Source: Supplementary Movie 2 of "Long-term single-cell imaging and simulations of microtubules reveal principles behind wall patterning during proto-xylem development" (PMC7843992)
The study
The authors switch on the transcription factor VND7 in Arabidopsis seedlings with dexamethasone, so that hypocotyl epidermal cells turn into proto-xylem-like cells. They film cortical microtubules in single living cells and use the measurements in computer simulations.

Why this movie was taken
It is one of four long recordings at high time resolution (this is cell 1), made to follow both the whole array and the growing and shrinking ends of individual microtubules. One induced hypocotyl cell is shown in a single greyscale panel; white is YFP-labelled tubulin (YFP-TUA5 in the text, YFP-TUB in the movie legend). Spinning disc microscopy. Images were taken every 5 s for 5 min, once every 30 min, so the printed clock jumps between bursts; the file has 119 frames and may not include every image. The clock runs from 00:00:00 to 03:34:50; the time since induction at the start is not stated for this cell (typically 6–11 h). Scale bar 10 µm.

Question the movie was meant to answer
How, where and how fast do the arrangement, density and dynamics of cortical microtubules change, if at all, after induction?

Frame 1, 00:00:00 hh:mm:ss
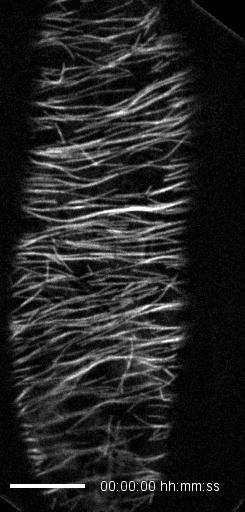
The cell is a hypocotyl epidermal cell that VND7 is reprogramming towards a proto-xylem fate, seen through the tubulin of its cortical array. These microtubules lie just under the plasma membrane and have no centrosome. In plant cells generally, γ-tubulin complexes nucleate new ones, often from the sides of existing microtubules. Plus ends then grow and shrink, shallow encounters bundle, steep ones often end in catastrophe or crossover, and katanin severs. The array guides cellulose synthase, so in proto-xylem, microtubule bands template the wall thickenings that keep water-conducting vessels open. The recording asks how an even array becomes bands separated by emptied gaps, and whether dynamics change locally as it does.

At this point the array is already strongly ordered but not yet clearly banded. Most microtubules run roughly transverse to the cell's long axis, tilting more obliquely in places. Tubulin signal still fills most of the cortex, with a few brighter strands that are probably bundles, and small sparse patches that cannot yet be called future gaps. Scattered short or steep microtubules still cross the main direction, especially toward the lower end, so alignment is incomplete. One frame cannot reveal growth or turnover, nor whether VND7 produced this transverse order or inherited it.

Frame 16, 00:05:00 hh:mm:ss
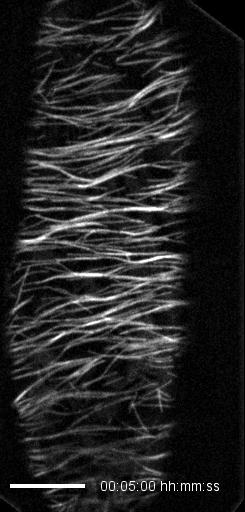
The array is rebuilding itself microtubule by microtubule while keeping its overall transverse order. Within five minutes many individual strands are replaced, yet some bundles outlast them: the long mid-cell bundle and the V-shaped one above it stay recognisable. In other Arabidopsis cells plus ends grow several micrometres per minute, so turnover this fast is expected.

The steep microtubules at mid-cell at the start are largely gone by about 00:02:40, and the star-like crossing near the lower end also disappears. This probably reflects catastrophe or severing of misaligned microtubules. New steep ones still appear along one flank and near the lower end, so the clean-up is local and incomplete.

At mid-cell, neighbouring strands draw together into brighter bundles from about 00:03:20, leaving narrow dark slits between them. Zippering at shallow angles, or nucleation along existing bundles, could both do this. The slits are irregular and tubulin still covers most of the cortex, so this is bundling, not yet banding.

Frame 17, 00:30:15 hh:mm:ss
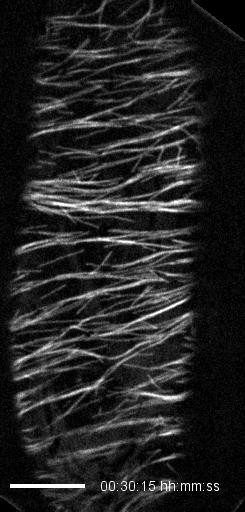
The array is starting to separate into bundled and thinned regions, the first hint of banding. During the unfilmed 25 minutes, the fine microtubules that filled the spaces between bundles became fewer. The most crowded group, above mid-cell, now holds several parallel bundles with darker strips of cortex on both sides. Bundles within it stay bright, so simple bleaching or defocus is unlikely to explain the thinning, though a small focus change could add to it.

The V-shaped bundle and long mid-cell bundle can no longer be identified, so those bundles were not fixed tracks. Bundles were probably remodelled while unsupported microtubules in between shrank without being replaced; the gap between bursts hides whether catastrophe, severing or reduced nucleation did this.

Separation is incomplete: single microtubules still cross the strips, and short ones diverge from the crowded group into the clearing below, perhaps from branched nucleation. The lower half remains oblique and unevenly spaced, so banding is not advancing uniformly.

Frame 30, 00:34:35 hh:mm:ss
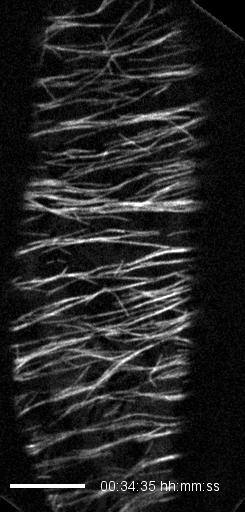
The cell is holding its early pattern by turnover. The crowded group above mid-cell stays dense and the strips beside it stay sparse, while individual microtubules come and go within both.

Sparse cortex is not free of growth. Just below mid-cell, a steep microtubule reaches from a transverse bundle to the next one by 00:30:35, is cut back to a stub by 00:31:35, and extends along almost the same line again, at roughly 4 µm per minute, to span the gap by 00:32:35. The stub never quite vanishes, so this may be rescue of the same microtubule; new branched nucleation at the same place could look similar. A long steep one further down is shorter by 00:34:35. Gaps therefore probably stay open partly because entrants rarely hold their full length; shrinkage and severing cannot be separated here.

Meanwhile bundles strengthen locally: strands along one flank at mid-cell draw together from about 00:32:15, and a thick oblique bundle consolidates in the lower half. Steep microtubules converge into a new star near the upper end, so order is still being lost in places as it is gained elsewhere, and full bands have not formed.

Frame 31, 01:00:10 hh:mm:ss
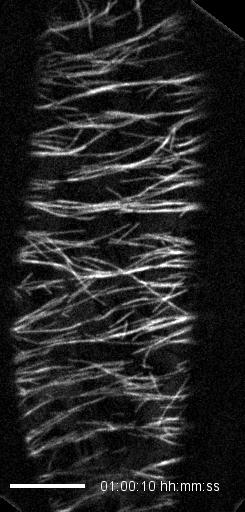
The array is still separating into bundles and clearings, but long misaligned microtubules are now challenging that order around mid-cell. Over the unfilmed 25 minutes the crowded group above mid-cell narrowed to a tight transverse set, and the strip just below it stayed nearly empty. Individual strands turn over in minutes, so this site is probably being maintained by local renewal, not by the same stable polymers.

Below that strip, long microtubules now run against the prevailing tilt, crossing transverse bundles and cortex that had been sparse. They evidently crossed several bundles without being lost, so steep encounters do not always eliminate entrants. Whether they branched from bundles or grew in from the flank was not filmed.

In the lower half, the thick oblique bundle has gone and a dark strip has opened between more transverse strands; the star near the upper end has also disappeared. Single bundles are therefore still disposable. Yet many bundles meet the flanks close to where they did at 00:34:35, more often than a chance overlap would give, so positions along the cell edge are already being remembered while the strands between them are rearranged.

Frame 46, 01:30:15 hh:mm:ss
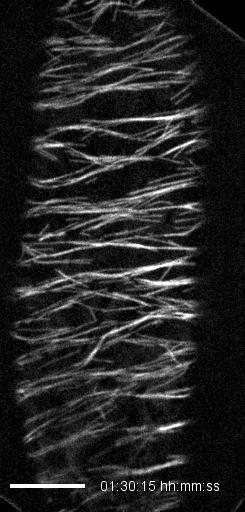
The array removes its misaligned microtubules quickly here, then shifts its clearings. Of the long microtubules that ran against the tilt below mid-cell, the one toward one flank is already shorter by 01:00:50, and both are gone or reduced to fragments by 01:01:50, while the bundle they crossed persists. Crossing a bundle therefore did not give them a lasting place; catastrophe or severing at crossovers could each explain the loss. New steep ones soon gather along the opposite flank, so correction keeps pace with fresh disorder.

The nearly empty strip is meanwhile invaded: oblique microtubules rise from its lower border and reach across most of it by 01:04:10, probably from branched nucleation. By 01:30:15 strands occupy it, and a new clearing has opened just below. That gap was thus provisional, although many bundle sites elsewhere, above all along the flanks, are still where they were before the unfilmed interval. Bundles in the upper half now stand further apart with fewer fine microtubules between them, whereas a thick bundle bends steeply across the lower half, so banding remains uneven.

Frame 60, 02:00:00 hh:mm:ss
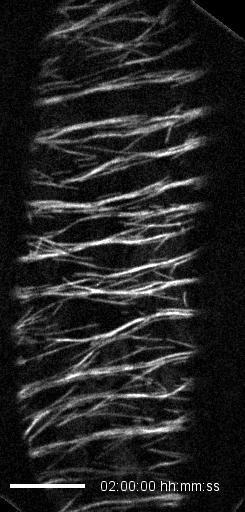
The array has now crossed from loose bundling into recognisable banding. By 02:00:00, most tubulin signal lies in transverse to slightly tilted bundles, roughly 3–5 µm apart along much of the cell, with far fewer fine microtubules between them. Many bands meet the flanks where bundles already did at 01:30:15, so several sites are becoming stable even though strands between the flanks were rearranged.

The filmed burst shows a gap being entered but not filled. Just below the mid-cell bundle, a microtubule lying along the main direction reaches furthest at about 01:30:55, draws back by roughly 3.5 µm by 01:31:35, regrows by 01:32:15, shrinks again by 01:33:15, and is still there at 01:34:35. Its tip thus alternates between growth and shrinkage and never crosses the whole gap, although its orientation is right. Gap cortex could favour shrinkage, as MIDD1 and kinesin-13A do in metaxylem pits (PMC9065968), and a similar mechanism is thought likely in proto-xylem (PMC11811878), but ordinary dynamic instability would look the same in a single microtubule.

Most consolidation went unfilmed. Crossing microtubules persist near the upper end and along one flank, and some gaps are still bridged.

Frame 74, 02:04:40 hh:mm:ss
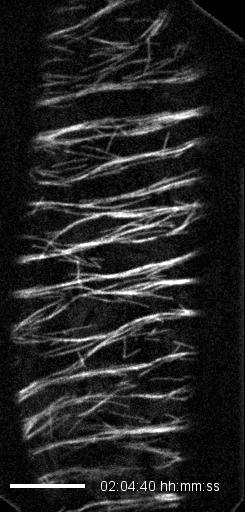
The bands are now holding their positions while the microtubules around them turn over. Over nearly five minutes most bands keep their places at both flanks. The second complete band from the upper end gains strands in the slit between its two halves toward one flank, but the halves stay splayed through its middle, so a band can hold its site before its microtubules are tightly bundled.

Gaps are still being entered from their borders. In the upper half, a steep microtubule grows out of one band, bridges to the next from about 02:00:20 to 02:02:40, and by 02:03:00 is only a fragment lying free in the gap. That fragment then regrows, shrinks and regrows, touching the lower band again by 02:04:20. It apparently came loose from its parent band, by severing or by loss of its rear end, yet survived. At mid-cell, shallow strands repeatedly extend from one band toward the next. One reaches it by 02:04:00 but has drawn back by 02:04:20, whereas a steep bridge there lasts from 02:04:00 to 02:04:40. Gap cortex therefore permits growth and regrowth, and clearance probably depends on how often entrants shrink back.

Banding remains uneven: oblique strands join neighbouring bands along one flank below mid-cell, and the upper end stays disordered.

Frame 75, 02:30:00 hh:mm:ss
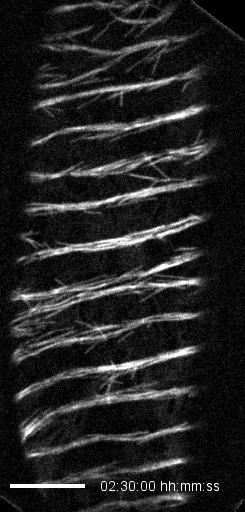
The array has resolved into a nearly complete series of transverse bands, mostly about 5 µm apart, and this happened mainly by clearing and sorting between existing band sites. Most bands still meet the flanks where they did at 02:04:40, but the oblique strands linking them are largely gone. The clearest case is above mid-cell, where a web of three or four merging bundles has become two separate bands with almost empty cortex between them. One site that had held a bright bundle at its flank has been given up there, so spacing is evened out partly by removing a surplus bundle. Several parallel strands remain visible in the lower of the two, so a band is a set of aligned microtubules.

The unfilmed 25 minutes hide the mechanism. Loss of linking microtubules, together with zippering and growth along the bands, would fit. Katanin, which cuts cortical microtubules at crossovers and at nucleation sites (PMC10095862), could have helped.

Order has reached most of the formerly disordered upper region, though not its very end. Short microtubules still leave bands into gaps, so entry continues. Just below mid-cell, two neighbouring bands remain unresolved: they are separate at both flanks but share microtubules through the middle.

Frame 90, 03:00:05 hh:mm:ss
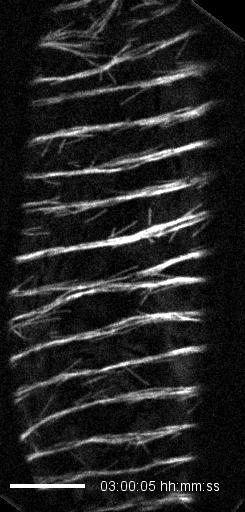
The banded array is now largely being maintained, with sorting confined to a few unresolved sites. Most bands still meet both flanks where they did at 02:30:00. Just below mid-cell, one loosely split band draws its strands together between about 02:32:40 and 02:34:00 and is tighter still by 03:00:05, which fits zippering or growth along existing microtubules.

The neighbouring pair above it stays fused: the two bands are separate at each flank but share microtubules in the middle. By 03:00:05 one strand set runs unusually flat and the other unusually steep, so at least some microtubules cross over from one band's site to the other's. Such a junction probably resolves slowly because shallow strands can be bundled rather than lost.

Gaps still receive steep microtubules from the bands. One below the tightening band seems detached from it by 02:31:40 and grows past the next band by 02:32:00. Its upper end then stays put while its lower end retreats into the gap by 02:34:00, only to extend again by 02:34:40. Katanin could have freed it, but that event was not seen. Near the upper end, oblique strands have been rearranged into another nearly continuous band, leaving disorder only beyond it.

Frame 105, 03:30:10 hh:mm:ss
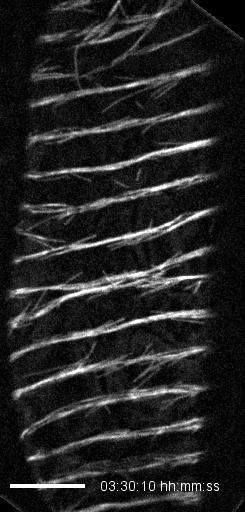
The banded array is in a steady state: most bands still meet both flanks at the same sites, while their microtubules keep turning over. Below the fused pair, a steep microtubule crossing the next band at 03:01:05 is reduced to a stub by 03:02:05, but one extends again along nearly the same line by 03:02:45, draws back by 03:03:25, and is out once more by 03:04:45. Rescue of the stub or repeated nucleation at one place would both fit. A second one grows up from the band below until it lies free in the gap, then shrinks back by more than 2 µm within 20 s and is gone by 03:01:45. Entrants therefore keep probing the gap without filling it.

The fused pair does not resolve. Short strands repeatedly splay from its two bands and bridge them, and by 03:30:10 they still share a broad middle stretch. New microtubules, probably nucleated on both bands, may renew the junction as fast as old links disappear. The band below still shows two strands until at least 03:04:25, so its earlier tightening was not final; it is compact by 03:30:10.

Near the upper end, the band I called nearly continuous has thinned and frayed, while transverse bundles gather beyond it. A band is therefore still reversible where its surroundings remain disordered.

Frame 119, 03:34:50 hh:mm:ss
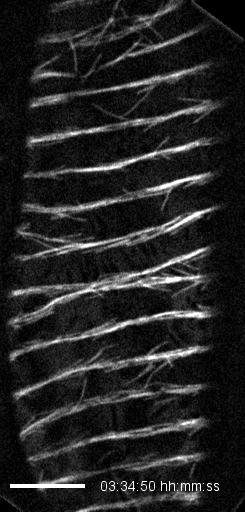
The banded array ends the recording in the same steady state: bands still meet the flanks where they did at 03:30:10, while microtubules keep entering the gaps between them. Entry recurs at particular places. In the lower half, one band keeps putting out steep branches near one flank. Two on its lower side shorten to fragments by about 03:33:10, yet microtubules extend again along nearly the same lines within 40 s and stand there at 03:34:50. Because fragments remain in the gap, regrowth of the same microtubules is as likely as repeated branched nucleation.

Loss is not always fast. In the upper half, an oblique microtubule running against the bands' tilt leaves one band by 03:31:10 and reaches the next by about 03:32:10, its tip growing at roughly 5–8 µm per minute. Its rear end comes free and creeps away from the parent band, its tip falls back at 03:32:50 and regrows, and it survives to the end. A steeper one in another gap above mid-cell grows at about 5–6 µm per minute, touches the next band at 03:33:50, then backs off by some 2 µm but also persists. Gaps stay sparse although growth in them is quick, probably because shrinkage balances it on average.

Above mid-cell, a band's forked end at one flank draws together, probably by zippering. The fused pair and the upper end remain unresolved, so banding is nearly complete but not uniform.

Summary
This cell builds a banded cortical array by continually replacing microtubules, not by moving a fixed set. New ones probably branch from existing ones. Some align and bundle, while others probe the spaces between, shrinking and regrowing without filling them. At 00:00:00 a dense, roughly transverse array fills the cortex. By 00:30:15 fine microtubules have begun to thin between bundles. Around 01:00–01:30 order is contested: long misaligned microtubules appear and are removed, and some bundles vanish. Yet the sites of the later bands already stand out by 01:00:10, when tubulin there is about 1.6 times that in future gaps, against no difference at 00:30. Bands are recognisable by 02:00:00. By 02:30:00 most are separate, about 5 µm apart, with nearly empty gaps, and one surplus bundle above mid-cell has been given up. From 03:00:05 to 03:34:50 most bands keep their places while microtubules come and go. Two neighbouring bands stay fused in the middle, and the upper end remains disordered. In proto-xylem such bands guide cellulose deposition, but no wall is visible here.

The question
The movie answers this partly. Arrangement is clear: a transverse array becomes regularly spaced bands, first as a bias of sites by 01:00, then sharply between 02:04:40 and 02:30:00. Density shifts between places: from the start to the 03:00 burst, signal above background rises about threefold where bands form and falls about fivefold in the gaps. Signal does not fall within bursts, which argues against rapid bleaching, though display scaling is unknown. Dynamics are answered least. A few hand-marked ends in sparse cortex grew at about 4–8 µm per minute and shrank at about 2.5–7. Entrants often recur on one line (00:30:35–00:32:35, 03:01:05–03:04:45), and some last minutes (01:30:15–01:34:35, 03:31:10 to the end). The file keeps one image every 20 s and ends inside bands cannot be followed, so a band–gap difference in catastrophe is unproven. Most sorting falls in unfilmed intervals. Without an uninduced cell or known start time, VND7's effect cannot be separated from prior order. The study's other three high-resolution recordings begin less aligned and also end banded, so strong order at the start is not required.

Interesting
1. The bands share a tilt of about 12°, each rising by roughly one band spacing across the visible face. The early array leaned about 10° the same way, and the other three cells also keep the sense of their lean, so the pattern may inherit its orientation. If the far side continued the rise, the bands would be a helix with more than one strand; if it reversed, they would be tilted rings. Both annular and helical walls occur in proto-xylem (PMC9065968). The tilt is clear; the helix is a guess. Imaging the whole circumference, then staining the wall, would test it.

2. The fused pair lies closer together at the flanks (roughly 3–4 µm) than most neighbours (about 4.3–5.5 µm) and shares microtubules from 02:30:00 to the end. Close spacing may let shallow microtubules bridge and bundle faster than they are lost. Persistence is well supported, the cause weakly. Spacing and junction lifetime could be compared across cells and in katanin mutants.

3. Entrants repeatedly come back along the same line after shrinking to a stub or a free fragment (00:30:35–00:32:35, 02:03:00–02:04:20, 03:01:05–03:04:45, 03:30:10–03:34:50). This could be rescue of surviving microtubules or a nucleation hotspot. That they recur is well supported; the cause is open. Imaging a plus-end marker and γ-tubulin complexes with tubulin, at the original 5-s interval, would separate the two.

